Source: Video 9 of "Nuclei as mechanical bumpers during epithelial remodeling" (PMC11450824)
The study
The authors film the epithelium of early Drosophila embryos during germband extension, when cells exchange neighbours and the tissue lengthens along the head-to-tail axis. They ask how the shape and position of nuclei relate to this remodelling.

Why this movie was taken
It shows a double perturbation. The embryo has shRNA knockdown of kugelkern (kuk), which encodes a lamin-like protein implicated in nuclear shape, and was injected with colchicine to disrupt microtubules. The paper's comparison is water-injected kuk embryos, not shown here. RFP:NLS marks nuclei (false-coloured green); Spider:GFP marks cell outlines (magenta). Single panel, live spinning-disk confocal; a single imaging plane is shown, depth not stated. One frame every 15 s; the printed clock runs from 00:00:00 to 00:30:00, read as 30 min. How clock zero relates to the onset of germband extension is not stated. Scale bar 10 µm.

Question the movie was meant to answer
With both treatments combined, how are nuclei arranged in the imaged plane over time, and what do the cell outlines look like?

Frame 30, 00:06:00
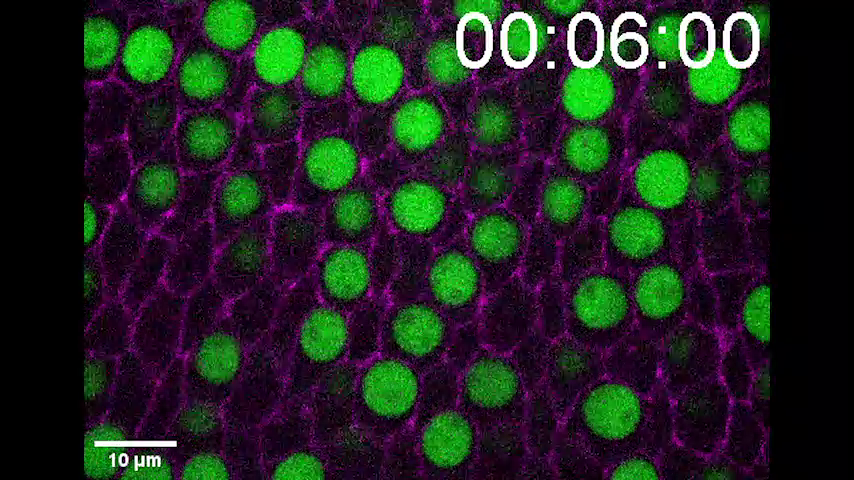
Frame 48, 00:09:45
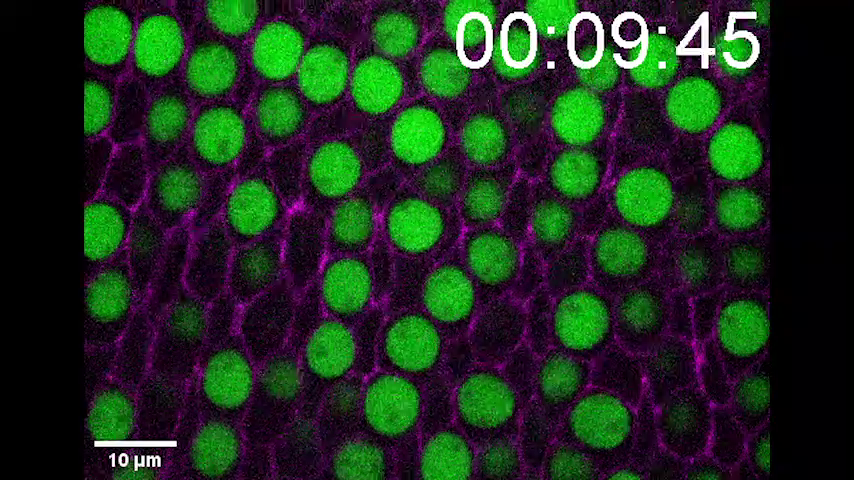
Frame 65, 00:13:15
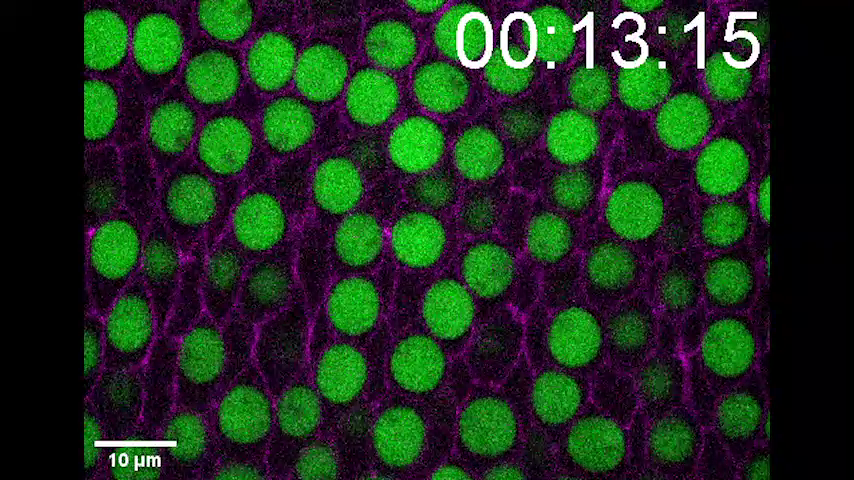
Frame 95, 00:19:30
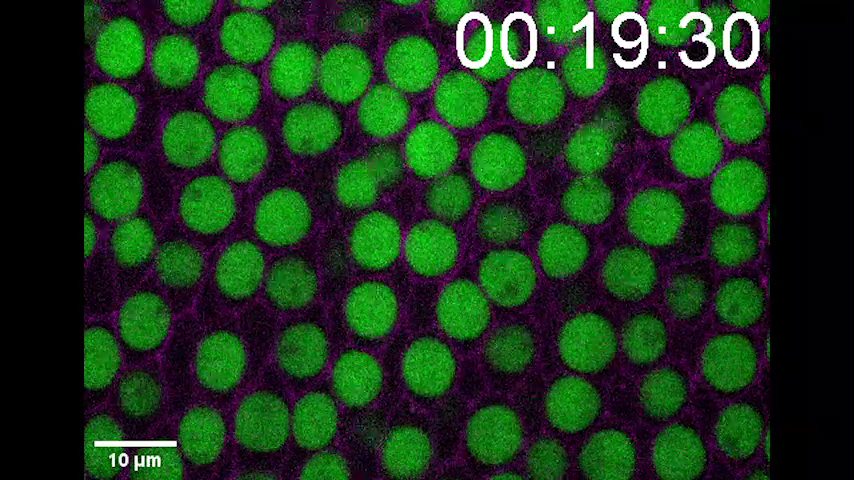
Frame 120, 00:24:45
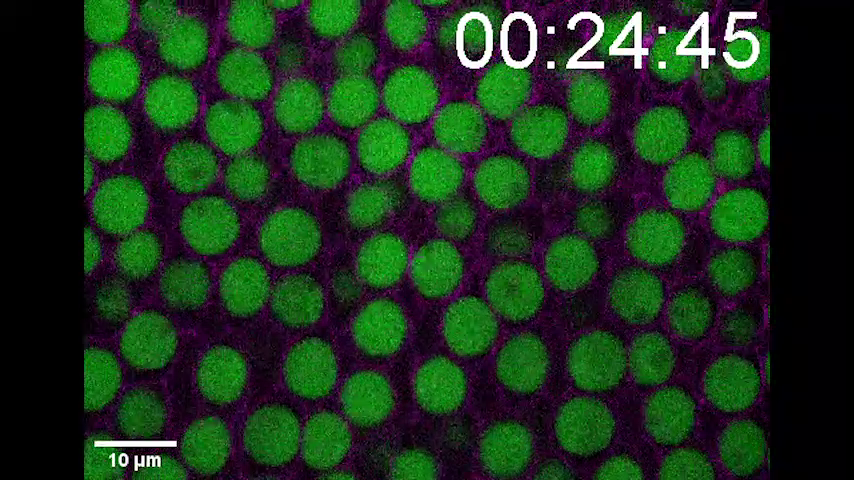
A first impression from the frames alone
The flank that extends early later loses that extension and widens at right angles, so its strain axis reverses. Seen: two trackable nuclei on the elongated-cell flank, by eye from the sheets, lie about 37.5 µm apart along the stretch axis at 05:00-06:00, 44 µm at 13:15-19:30, 40.5 µm at 24:45 and 37 µm at 30:00. The whole gain of about 17% is given back. Mid-field rises by about 6% and falls back; the far flank shows no such gain. Across that axis, a pair on the same flank stays near 28 µm until 19:30 and reaches about 30 µm by 30:00. The flow also reverses: about 3 µm one way in the first 2.5 min, a pause, then increasing displacement the other way. The notes list these steps but never join them as one reversal. Established: invaginating mesoderm can stretch ectoderm along the dorsoventral axis before germband extension narrows that axis. Inference: the stretched axis may be dorsoventral, so the early phase would be pulling and normal-direction convergent extension would emerge only late here. Elastic recoil, or a curved sheet tilting and levelling, could give the same numbers.

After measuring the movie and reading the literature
One flank stretches, then reverses its strain
In one fly embryo with round nuclei and disrupted microtubules, one side of the filmed tissue first lengthened, probably in the back-to-belly direction, and then shortened again while widening at right angles; normal embryos are known to be pulled this way early, and whether the return is passive spring-back or active tissue extension could not be told.

What cannot be settled comes first. The movie has no labelled axes, no visible mesoderm and no second embryo of this treatment, so the cause of the strain is untested. The test meant to separate passive spring-back from active extension did not discriminate.

The observation itself holds. On the left flank, 16 of 16 near-vertical nuclear pairs lengthen by 13 min and all 16 have shortened again by 30 min. They share 12 nuclei, so they are not 16 independent samples. Affine fits give 19% vertical stretch from 5 to 13.3 min (n=10), then 16% vertical shortening with 15% horizontal widening from 19.5 to 30 min (n=23), at nearly constant area. Membrane patches tracked with nuclei masked show the same signs. The mid-field follows weakly and the right flank does not lengthen. Tilt would need more than 20 µm of height between nuclei sharing one plane, and would not widen the tissue.

Two details change the first reader's picture. The flank narrows early instead of holding its width. The complete give-back is an average: the upper-left cohort passes its starting shape (n=8) while the few lower-left nuclei remain lengthened.

The early phase looks ordinary. Matching Fig. 8B to clock 27 puts extension onset near clock 7, so the stretch ends at about +6.5 min. Wild-type ectoderm is pulled dorsoventrally by mesoderm until 7-9 min and then shortens on that axis (PMC11081494). That this is the same pull here is inference. The colchicine-only embryo has the same order of events, but the uninjected kuk panel shows no early opposite phase and the control only a weak one: 1 of 3 panels is a clear repeat.

The late phase is open. Average return to starting length favours release. Upper-left overshoot favours active extension, as the reader inferred. Neighbour links lost on the left, 3 of 46, are no rarer than the 21 of 269 in Video 6, which clearly overshoots, so few swaps cannot be used as evidence for recoil.

The source figures examined that show this treatment (8, 9, S3) do not plot the reversal. Fig. 9D's pooled trace rises and falls slightly, and its endpoint rate would cancel the two phases. The result is a single new case of known behaviour, with the mechanism of its second half undecided.

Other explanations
For the late phase, two readings remain open:
1. Passive release of the stretch, about 0.35. For: the left-flank average ends near its starting shape (vertical 1.00±0.03, horizontal 0.93±0.05 of time 0). Against: the upper-left cohort overshoots.
2. Active convergent extension emerging late (the reader's inference), about 0.35. For: upper-left overshoot; Video 6 overshoots by summed bins (about -10% vertical, +12% horizontal). Against: no horizontal gain mid-field or right; left horizontal length stays below its time-0 value on average.
Link loss does not separate them: 3 of 46 left-flank links lost here (6.5%) against 21 of 269 in Video 6 over the same clock window (7.8%); 5 of 46 by my earlier length-limited count. Affine residual 1.17 µm here, inside Video 6's 0.75-2.23 µm.

Other rivals:
3. Tilt or focal shift, about 0.07 for the left flank. Against: 16% foreshortening needs about 33° and over 20 µm of height between nuclei that share one plane, and gives no widening. For: may contribute to mid and right area loss (0.74 and 0.65 of start).
4. Nuclei sliding inside cells, below 0.05: membranes agree.
5. Tracking, drift or looping artefact, below 0.03.
6. A neighbouring fold or one-sided injection effect: untestable, and would fit the left-right gradient.

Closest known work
PMC11081494 (opened by keyword), nearest: invaginating mesoderm pulls the ectoderm in DV; stretch peaks near 3 min and ends by 7-9 min of GBE, then cells shorten in DV and lose area; little stretch in twist. Same: order and approximate timing. Different: wild type and twist, apical cell shapes. Left as new: only that one kuk-plus-colchicine embryo shows the sequence on one flank, with nuclei as landmarks.

PMC4636290 (abstract only): endoderm pull elongates cells along the anterior-posterior axis in a gradient.
PMC12697561 (opened by keyword): nuclear dispersion follow-up; no strain reversal in the passages returned.
PMC13060839 (abstract only): model with external stress in posterior germband.

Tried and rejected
First tracker without drift prediction swapped identities, replaced. Fig. 8B first placed by eye near clock 20, corrected to clock 27. Elastic recoil as the preferred late mechanism: dropped after the Video 6 comparison showed similar link loss and a cohort split showed upper-left overshoot. Membrane anisotropy as flank-specific support: dropped, since the right flank shows it too. Tilt and nuclear sliding rejected as main causes on the left. Video 4 axes are tilted with 12-31 µm drift, so its strain is hard to compare.

